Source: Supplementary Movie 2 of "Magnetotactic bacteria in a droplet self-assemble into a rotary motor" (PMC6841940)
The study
The authors enclose swimming Magnetospirillum gryphiswaldense MSR-1, bacteria that carry an internal chain of magnetic particles, in water droplets suspended in hexadecane oil. They apply a constant, uniform horizontal magnetic field and study bacterial motion at different cell densities, field strengths and droplet sizes. The suspension is a roughly equal mix of north-seeking and south-seeking cells.

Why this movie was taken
It is the low-density case (about 10^14 bacteria per cubic metre) of a density comparison. One droplet of radius 43 µm is filmed at its equatorial plane under a 4 mT field; the red arrow marked B gives the field direction (up in the image). Imaging is x40 phase contrast with no fluorescent label; the average image was subtracted, so static features are suppressed and bright and dark texture marks differences from the average. The large circle is the droplet edge, with oil outside. Single panel, 25 frames per second, clock printed from 0 to 14 s. Scale bar 10 µm.

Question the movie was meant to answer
At low cell density, how are the bacteria distributed in the droplet under a constant magnetic field, and how do they move?

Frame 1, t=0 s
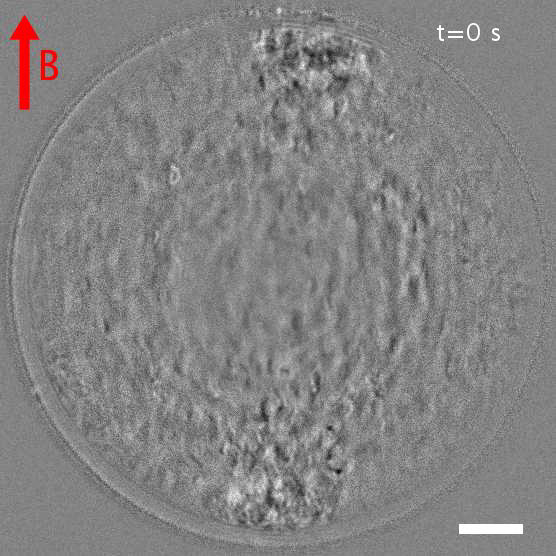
Magnetospirillum gryphiswaldense is a spiral bacterium that builds a chain of membrane-bound magnetite crystals, its magnetosomes, fixed along the cell axis. The chain works as a compass needle: the field turns the whole cell passively, while rotating flagella at the cell poles supply thrust. At 4 mT, magnetic torque should easily overcome thermal reorientation. North-seekers should therefore swim along B and south-seekers against it, until the oil interface stops them. Because the field is uniform, it orients the cells without pulling them, so any accumulation must come from swimming. The experiment asks where this sparse, mixed population settles and how it moves once confined.

The cells are already sorted at the clock's zero. Dense, irregular texture marks gatherings against the wall at both field-facing poles of the droplet, as expected if the two swimming polarities have separated, though one frame cannot identify north- or south-seekers. The gathering at the pole opposite the field direction trails farther into the interior. Weaker texture, partly elongated along B, elsewhere probably reflects scattered or out-of-focus aligned cells. Since averaging removes whatever stays still, the strong polar contrast suggests that cells there keep shifting rather than sitting jammed; later frames must test this.

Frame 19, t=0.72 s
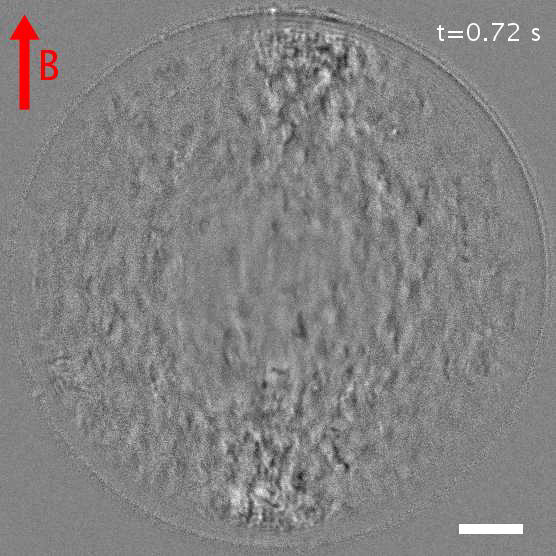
The bacteria hold their two polar gatherings while the cells inside them keep moving, which supports the earlier view that they are not jammed. Both stay against their walls, yet their fine texture loses half its pattern in about 0.2 s. MSR-1 in microfluidic traps averages about 40 µm/s (PMC9365388), so a free cell could move two body lengths or more in that time. Probably each cell keeps pushing along its field-aligned axis, slides or is jostled at the oil interface, and is held near the pole because magnetic torque resists its turning away. Spiral bodies rolling in place would also redraw the texture.

Beneath this churn, the inner parts of both gatherings drift away from their walls at about 2 µm/s. Wall-held swimmers probably drive fluid back behind them; in another magnetotactic species such backflow carries cells off the wall in plumes (PMC7419309).

Not everything moves fast: a B-aligned streak inside the droplet and a dark speck beside the opposite gathering shift only slightly, perhaps weakly motile cells. Surviving contrast therefore does not by itself prove vigorous swimming.

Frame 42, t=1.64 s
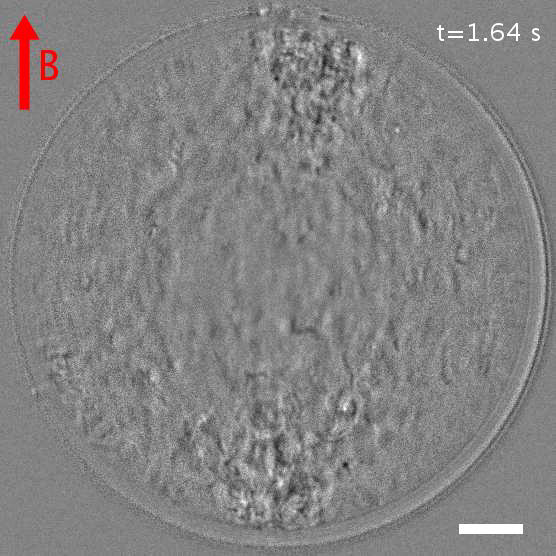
The bacteria keep both polar gatherings, and the field-side one looks compact again. The loosening I noted there was therefore probably fluctuation, not the start of dispersal. Grain within both keeps rearranging, as expected for cells swimming against the oil and being jostled. The inner part of the field-side gathering still drifts inward at about 2 µm/s and also toward one flank, while the opposite one shows no clear inward drift. At this gathering's inner flank, a B-aligned cell begins from about 1.1 s to show stripes running along its body about four times a second while it holds its place: probably a spiral body rolling on its long axis, so its flagella are turning.

The slow B-aligned streak inside the droplet develops a hook, and from about 1.3 s an arm roughly 4 µm long, about one cell length, lies across B. A normal magnetosome chain at 4 mT should swing a free cell back well within that time. The object is probably a weakly magnetic or non-magnetic cell, a bent or paired cell, or debris. The dark speck beside the opposite gathering hardly moves, so it is probably passive or stuck. The droplet edge also shifts slightly, which can restore contrast to stationary objects.

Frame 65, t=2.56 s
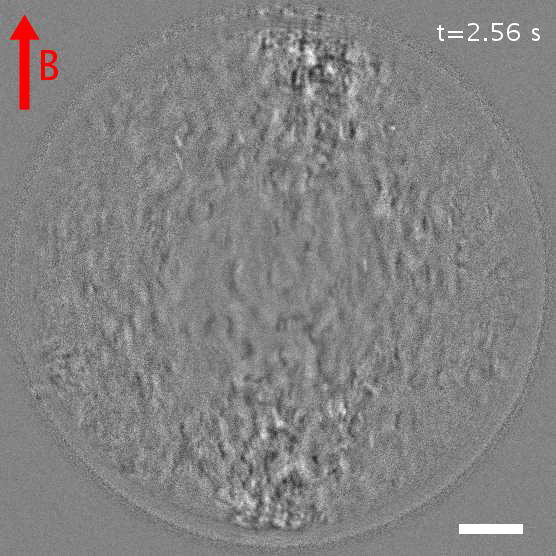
The bacteria stay sorted at the two field-facing poles while reshuffling within them. Both gatherings remain against their walls, although their inner parts drift inward at 1–1.5 µm/s. This suggests a balance in which swimming along the magnetic axis offsets jostling and slow backflow, with no net loss I can make out. The striped cell at the field-side gathering's inner flank is still rolling about four times a second without advancing, so a stationary cell need not have idle flagella.

The exceptions are also revealing. The hooked object still has an arm across B at 2.56 s, more than a second after it first turned. At the inner fringe of the gathering opposite the field, another object appears as a short transverse arc, contracts to a dark dot by about 1.96 s, then lengthens across B again by 2.24 s, without leaving its spot. It may be a cell turning end-on and back, which 4 mT should prevent if its magnetosome chain were normal. Both are probably poorly magnetic, non-swimming cells, though debris remains possible.

The earlier dark speck fades after 1.8 s, so "stuck" was too firm; it may have turned or left focus.

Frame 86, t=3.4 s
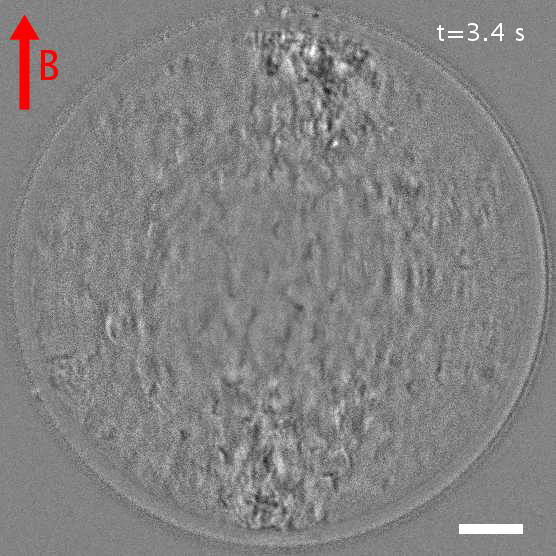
The bacteria keep their two polar populations, neither dispersing nor merging, while the grain inside each keeps being redrawn. Both still press against their walls, as expected if field-aligned thrust balances jostling. The field-side gathering now trails inward about as far as the opposite one, so the asymmetry I noted at the start looks like fluctuation. Along the flanks, streaks parallel to B probably mark aligned cells, but I cannot follow them well enough to show transit between poles or a return flow.

The turning object near the inner fringe of the opposite gathering repeats itself: it lies across B until about 2.7 s, shrinks to a dark dot by 2.84 s, then lengthens obliquely by 3.4 s. It drifts only 2–3 µm, far less than a typical swimmer would cover. This strengthens the reading of a weakly magnetic, non-swimming cell, probably tumbled by Brownian motion or neighbours' flows, though debris or focus change remains possible. The droplet edge shifts slightly again, so contrast near the wall need not be swimming.

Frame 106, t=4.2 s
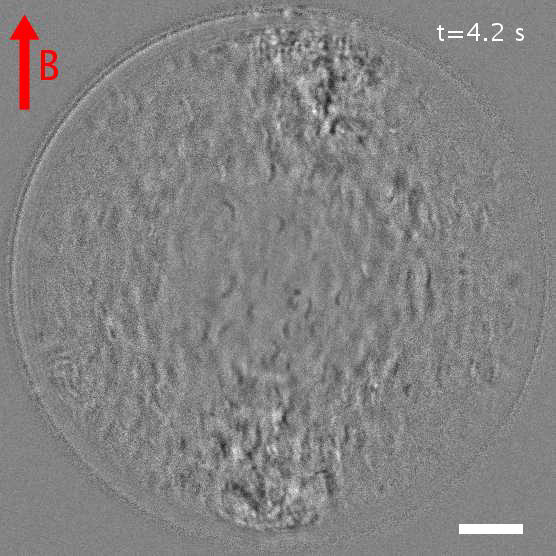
The bacteria remain split between the two poles, and the droplet's middle now shows unequal motility. Several short, gently curved bodies about 2–3 µm long, the size of MSR-1 cells, point roughly along B but barely advance. Some are not idle: one comma-shaped cell flips its curve from side to side about five times a second while staying within about 1 µm. The field fixes its axis but not its roll, so its flagella are probably spinning the body without net thrust; slowing MSR-1 have been seen rolling this way (PMC6817740). At this frame rate a faster roll could be undersampled.

Nearby, one B-aligned cell moves about 9 µm opposite to B, at roughly 11 µm/s, toward the gathering there. It is the first swimmer I can follow.

A kinked body near the centre changes outline repeatedly and shortens to small dark marks by 4.2 s while drifting only about 2 µm. Another stays across B beside the opposite gathering throughout. Both fit weak magnetism, though debris is possible.

Near the wall of the opposite gathering, a coarse dark patch persists from 3.92 to 4.2 s and slides sideways a few micrometres. Neighbouring cells may be moving together, but this is brief.

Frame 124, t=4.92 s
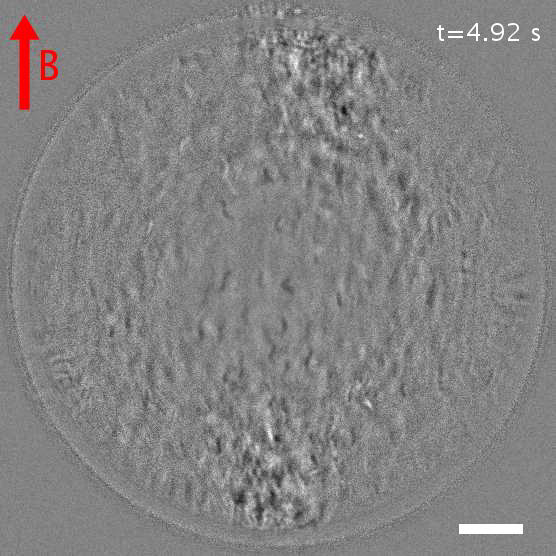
The bacteria keep both polar gatherings, and the interior again shows unequal motility. The B-aligned swimmer I followed at 4.2 s advances another 7 µm or so opposite to B, toward the gathering there, while others nearby hold their places to within 1–2 µm. Its path now spans about 20 µm at a steady 11 µm/s, slow for MSR-1. It is probably a south-seeking cell, or one in a reversed run, because neighbours that share its surroundings are not carried along with it.

The central kinked body again extends an arm across B near 4.44–4.56 s, then contracts to a dark mark without leaving its spot, which fits weak magnetism and no thrust, or debris.

At the inner fringe of the opposite gathering, an aligned streak stays put for most of the interval, so not every cell there is streaming toward the wall. The coarse dark patch near the wall no longer slides steadily sideways, so its earlier movement was probably local jostling.

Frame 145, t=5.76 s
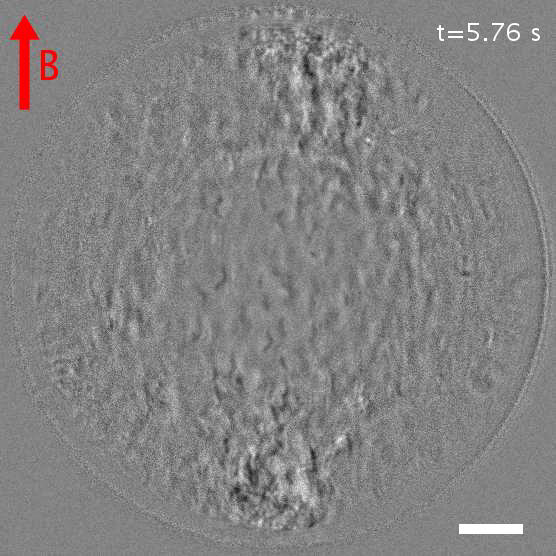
The bacteria stay divided between the two poles, so swimming along the field axis still outweighs whatever scatters them. At 5.76 s, B-parallel streaks trail inward from the field-side gathering, probably aligned cells waiting or pushing behind those at the wall. The grain in both gatherings keeps changing.

A bright speck beside the field-side gathering acts as a rough flow gauge. Probably a passive particle or a poorly motile cell, it drifts about 1.5 µm in 0.84 s, inward and toward the flank. The gathering's inner texture drifts the same way at a similar 1–2 µm/s, so there is probably a slow backflow away from the pole, though nothing strong.

In the middle, two curved bodies keep their places to within about 1 µm. One reverses its apparent tilt, then reverses it back, as a spiral cell rolling about its long axis would, because the field fixes that axis but not roll. Some outline changes I linked to weak magnetism may therefore be roll, although arms lying fully across B are harder to explain that way.

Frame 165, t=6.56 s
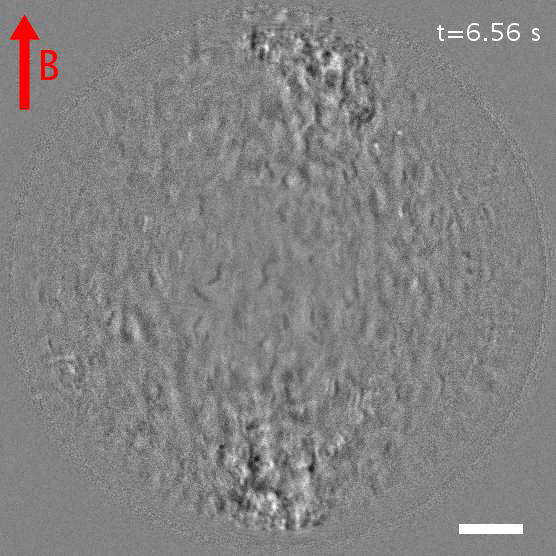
The bacteria stay gathered at both poles, but the field-side population changes shape without leaving its wall. From about 6.2 s its inward-trailing part lies off to one flank and the other side clears. By 6.56 s rounder grain has partly replaced the B-parallel streaks I took for queued cells, so that queue was short-lived. Cells are probably sliding along the oil and pushing neighbours aside, since the field fixes their heading but not their sideways position.

This does not look like strong circulation. The bright speck beside that gathering drifts only about 1.6 µm in 0.8 s, much as before, and a second speck nearby barely moves after 6.16 s.

Non-swimmers persist: beside the opposite gathering, a bright body keeps its place to within about 1 µm while the grain next to it is redrawn. In the middle, one curved body also stays put, and its neighbour lies oblique to B at 6.44–6.56 s, probably a weakly magnetic cell or a rolling spiral.

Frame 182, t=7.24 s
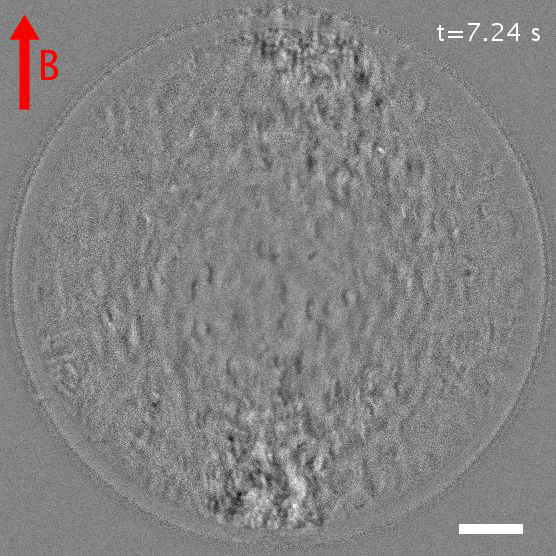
The bacteria keep both polar populations while their inner margins loosen and reform, so the stable pattern appears to rest on short-lived local arrangements. Beside the opposite gathering, cells form an oblique band about 15 µm long until 6.8 s, which breaks up by 7.0 s. Several streaks in it still lie near B, so its slant probably reflects the cells' staggered positions rather than a change of heading. The field-side population's inward tail also spreads into sparser texture by 7.24 s, with its wall layer intact.

The bright speck there moves under 1 µm, again arguing against strong circulation nearby. The droplet edge sharpens from 6.88 s, so a small shift may account for some regained contrast.

In the middle, the stationary curved body and its oblique neighbour resemble one sinuous body about 7 µm long at 7.0 s, then two near-B-aligned pieces by 7.24 s. My two-separate-cells reading is therefore less secure: this may be one long rolling spiral or an undivided pair, although overlap remains possible.

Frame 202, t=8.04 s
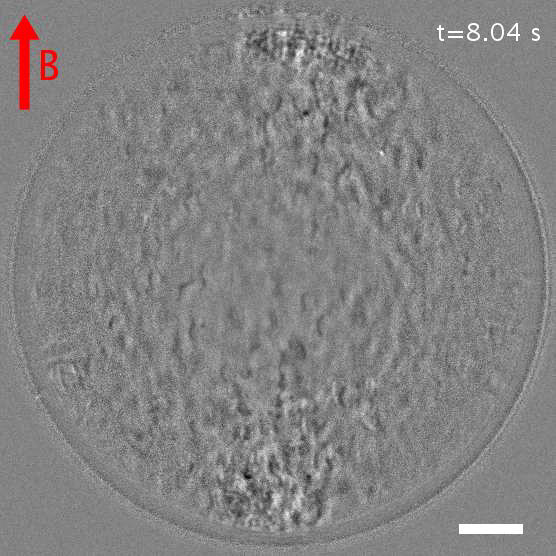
The bacteria remain sorted at both poles, with field-aligned thrust still holding each population against its wall. By 8.04 s the field-side cells form a flattened layer along the oil, with sparser cells trailing inward toward the same flank as before. The bright speck there drifts only about 0.6 µm, so I still see no strong local flow.

A B-aligned group or chain about 7 µm long sharpens at the inner fringe of the opposite gathering by 7.52 s, then blurs, keeping its place throughout. These are probably aligned but barely swimming cells changing focus, so lying at the fringe does not mean queueing. Deeper in, a dark body holds its place until 7.76 s, and a similar one lies about 6 µm nearer the wall by 7.92 s; one fast swimmer or two cells would both fit.

In the middle, the two near-aligned pieces again resemble one kinked body, with an arm steeply oblique to B. This favours an undivided pair bending at its junction over a single rolling spiral, though overlap remains possible.

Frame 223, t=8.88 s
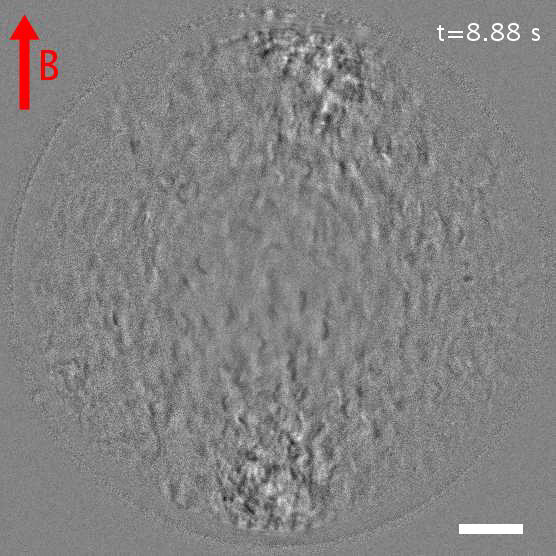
The field-side bacteria give up their flattened wall layer within the first few tenths of a second and, by 8.88 s, form a clump reaching roughly 15 µm inward toward the same flank as before. Cells remain at the oil, so this is rearrangement within the trapped population, not escape. Magnetic torque sets their heading, but crowding and the curved wall probably let them slip sideways. The bright speck nearby drifts only about 1 µm, so the reshaping still does not indicate strong circulation.

In the opposite gathering, a dark body creeps about 1 µm away from the wall until 8.32 s, then is lost. Another appears by 8.48 s roughly 12 µm away, mostly across B. That is implausibly fast for one aligned swimmer, so they are probably different cells; my fast-swimmer option at 8.04 s is correspondingly weaker.

Just inward of that gathering, a curved, near-B-aligned cell stays within about 1 µm throughout, again showing alignment without effective propulsion.

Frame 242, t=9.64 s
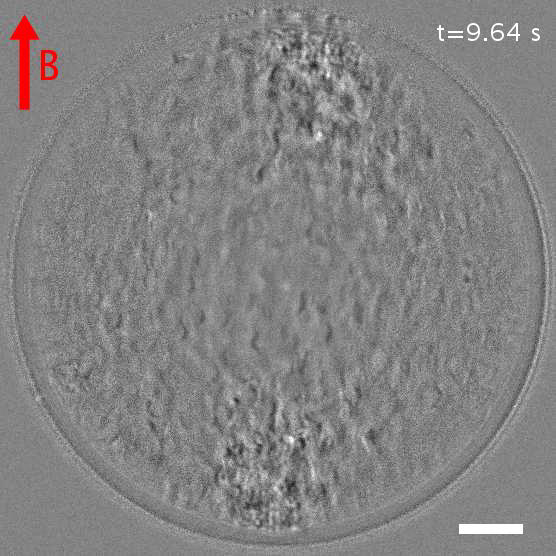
The bacteria still hold both polar populations, and the field-side clump keeps its inward reach of roughly 20 µm, more than the 15 µm I gave at 8.88 s, while its inner part becomes broader and rounder. Grain at the oil is redrawn throughout, so this is probably cells reshuffling against the wall and one another. A bright speck at the clump's inner fringe stays within about 1.5 µm from 9.12 s on, so strong circulation there remains unlikely.

In the middle, two curved, near-B-aligned cells keep their places to within about 1 µm, the clearest sign yet that alignment does not require propulsion. At the inner fringe of the opposite gathering, a B-aligned streak holds still until 9.12 s, becomes hooked by 9.28 s, then is lost. It may be a flexing pair, a rolling spiral or overlapping cells. A longer streak within that gathering, about 8 µm, is clear only at 9.0 s, so any file of cells there is short-lived. The droplet edge sharpens from 9.28 s, so a small shift may help stationary cells regain contrast.

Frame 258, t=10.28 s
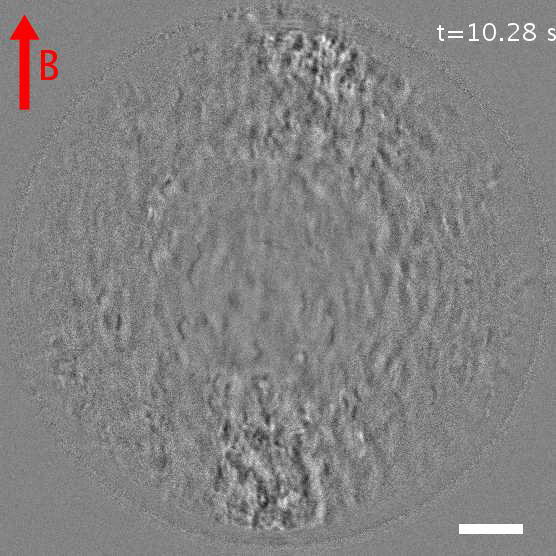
The field-side bacteria draw their densest part back toward the oil: from about 10.1 s, strong texture fills roughly the 10 µm nearest the wall, while a thinner tail still reaches about 20 µm inward. Cells probably swam wallward along B or slipped sideways out of the clump, but none can be followed doing so. The bright speck at its inner fringe barely moves until 9.96 s, then is lost, so it no longer tests for flow there.

In the opposite gathering, some streaks lie along or oblique to B by 10.16–10.28 s, but the population as a whole is no more coarsely grained or better aligned than usual, so chance overlap of cells would explain them. A cell-sized body there appears hooked at 9.84 s, then lies across B for at least 0.2 s. It may be a poorly magnetic cell, or overlapping cells.

In the middle, several curved cells again keep their places to within about 1 µm, one with a changing bend. These cells, advancing little if at all, remain unsorted while the two polar populations persist.

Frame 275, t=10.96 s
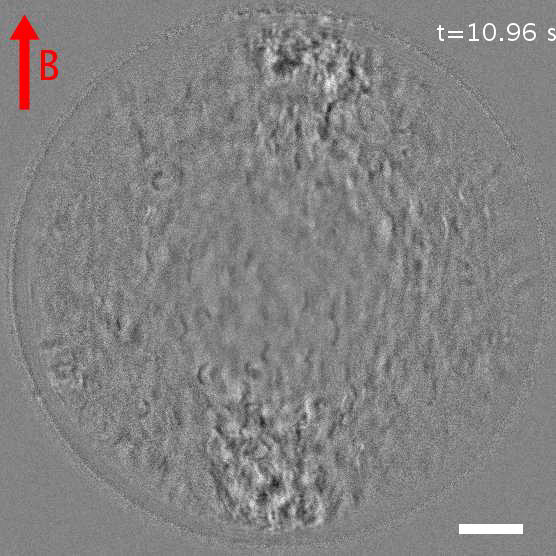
The bacteria keep both polar populations. In the gathering opposite the field, grain turns finer and rounder at about 10.4 s, but only within its usual fluctuation, so this is probably continued reshuffling, or cells rolling or shifting in focus, and not the loss of a distinct ordered state.

The field-side cells stay concentrated within about 12 µm of the oil, with a thinner tail still trailing inward along one flank, so the withdrawal toward the wall has held.

On the opposite flank, a body oblique to B until about 10.64 s becomes ring-like by 10.72 s without leaving its spot. It may be a non-swimming, weakly magnetic cell turning end-on, or one changing focus. At the inner fringe of the opposite gathering, a C-shaped cell holds within about 1 µm from 10.64 s, and two curved cells in the middle move no more than about 1.5 µm. Without effective propulsion, such cells remain unsorted.

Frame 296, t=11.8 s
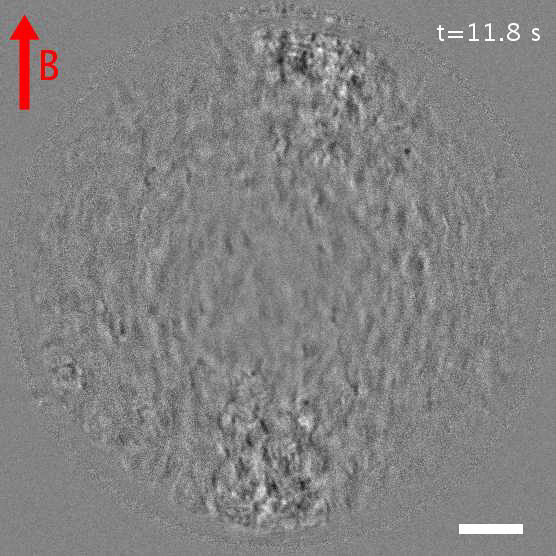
The bacteria keep both polar populations, and the gathering opposite the field briefly coarsens. Dark streaks oblique to B appear by 11.24 s, some spanning several cell lengths, and break into finer grain by about 11.7 s. Similar or stronger coarsening came near 4.7, 6.4 and 7.5 s, at irregular intervals, and the population's average direction stays within about 10° of B. Neighbouring cells may line up and scatter by chance, although overlapping cells or focus changes could make similar streaks.

At that gathering's inner fringe, a bright body stays within about 1 µm from 11.12 s on while the grain beside it is redrawn, so strong flow is unlikely there too. It shrinks from a B-aligned streak to a compact spot, perhaps a non-swimmer turning end-on or leaving focus. The C-shaped cell nearby also holds its place, straightening toward B by 11.52 s before fading.

The field-side cells remain densest near the oil, with a tail reaching about 20 µm inward. A dark speck beside that tail sharpens but barely moves, again showing no strong local circulation.

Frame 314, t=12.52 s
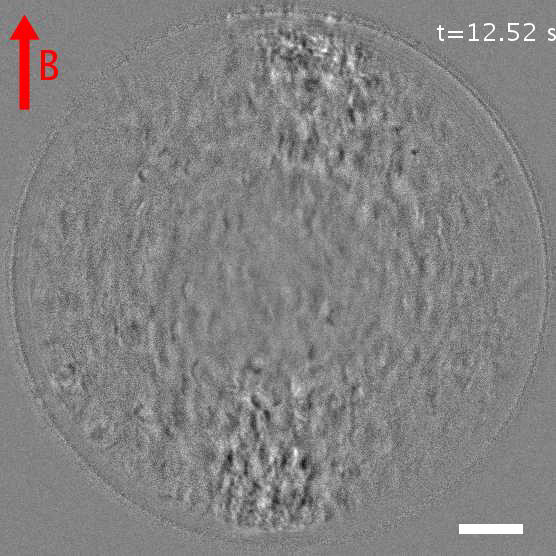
The bacteria keep both polar populations, and the gathering opposite the field lines up again: from about 12.3 s its coarse grain turns into short dark streaks, mostly near B by 12.52 s. This repeats the ordering seen at 11.24 s, now closer to the field axis, and supports brief alignment followed by reshuffling. The droplet edge flickers sharply on alternating sides, so a small shift may add contrast.

At that gathering's inner fringe, a dark dot opens into an arc partly across B by 12.28 s while staying within about 2 µm. It is probably a poorly magnetic non-swimmer turning, or a curved cell rolling. The bright body nearby holds its place until about 12.16 s, then becomes hard to identify.

The field-side cells remain densest at the oil, their tail reaching nearer 25 µm inward. The dark speck beside it drifts only about 1 µm, so strong circulation there remains unlikely.

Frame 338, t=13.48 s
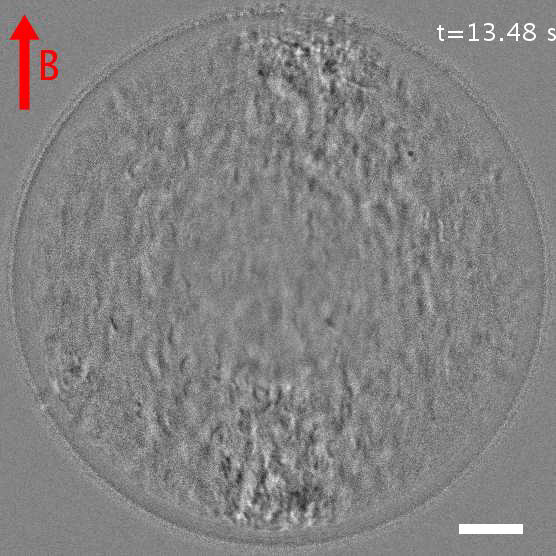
The bacteria keep both polar populations, and the gathering opposite the field again varies in order. Its near-B streaks dissolve into finer grain by 12.68 s, and from about 13.1 s texture parallel to B strengthens once more, less markedly than at 12.52 s and without unusually coarse files. Such episodes come at irregular intervals, so they look more like chance than a cycle. Neighbouring cells probably line up and are jostled apart, though the flickering droplet edge warns that focus or position shifts could contribute.

The gathering's inner fringe is much calmer. The arc partly across B holds its spot within about 1 µm and gradually blurs, a bright body beside it drifts no more than about 1.5 µm, and a hooked body holds still from 13.16 s. These are probably poorly propelled cells, so the fringe looks less like a queue of swimmers. In the middle, an oblique body also stays put.

The field-side cells concentrate within about 10 µm of the oil by 13.48 s, with a thinner tail along one flank. The dark speck beside it drifts only about 0.6 µm, so I still see no strong circulation there.

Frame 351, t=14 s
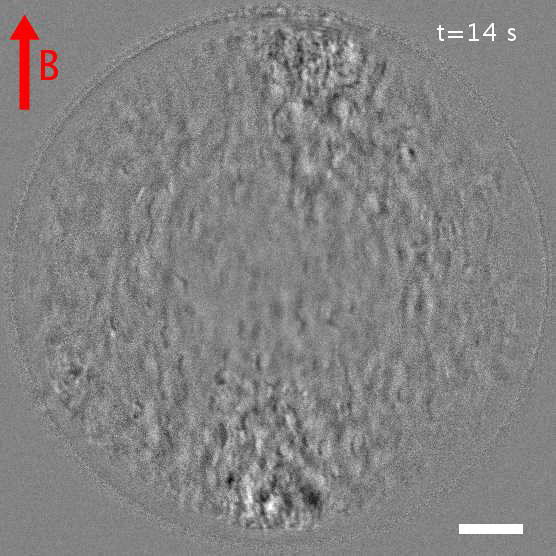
The bacteria end the movie as they began it, split between the two field-facing poles, so 14 s of reshuffling has not merged the populations. A slow backflow has nevertheless persisted: averaged over the movie, the inner parts of both gatherings drift away from their walls at about 0.5–1 µm/s, veering toward opposite flanks, as a weak circulation would. It is far slower than swimming, so this sparse suspension probably generates too little collective flow to overcome magnetic steering.

In the gathering opposite the field, a coarse dark patch near the wall strengthens and shifts only about 1 µm, while finer grain beside it is redrawn. This is the strongest coarsening of the movie there. Some cells are probably packed or overlapping for at least half a second, though defocus could contribute. At its inner fringe, a dark dot appears by 13.76 s and stays put, probably another poorly propelled cell.

Field-side cells remain densest near the oil, with a rounder-grained tail reaching 25–30 µm inward, no clear increase over much of the movie. The dark speck beside it becomes ring-like, probably by leaving focus, yet drifts only about 0.5 µm, so flow out on that flank is weak.

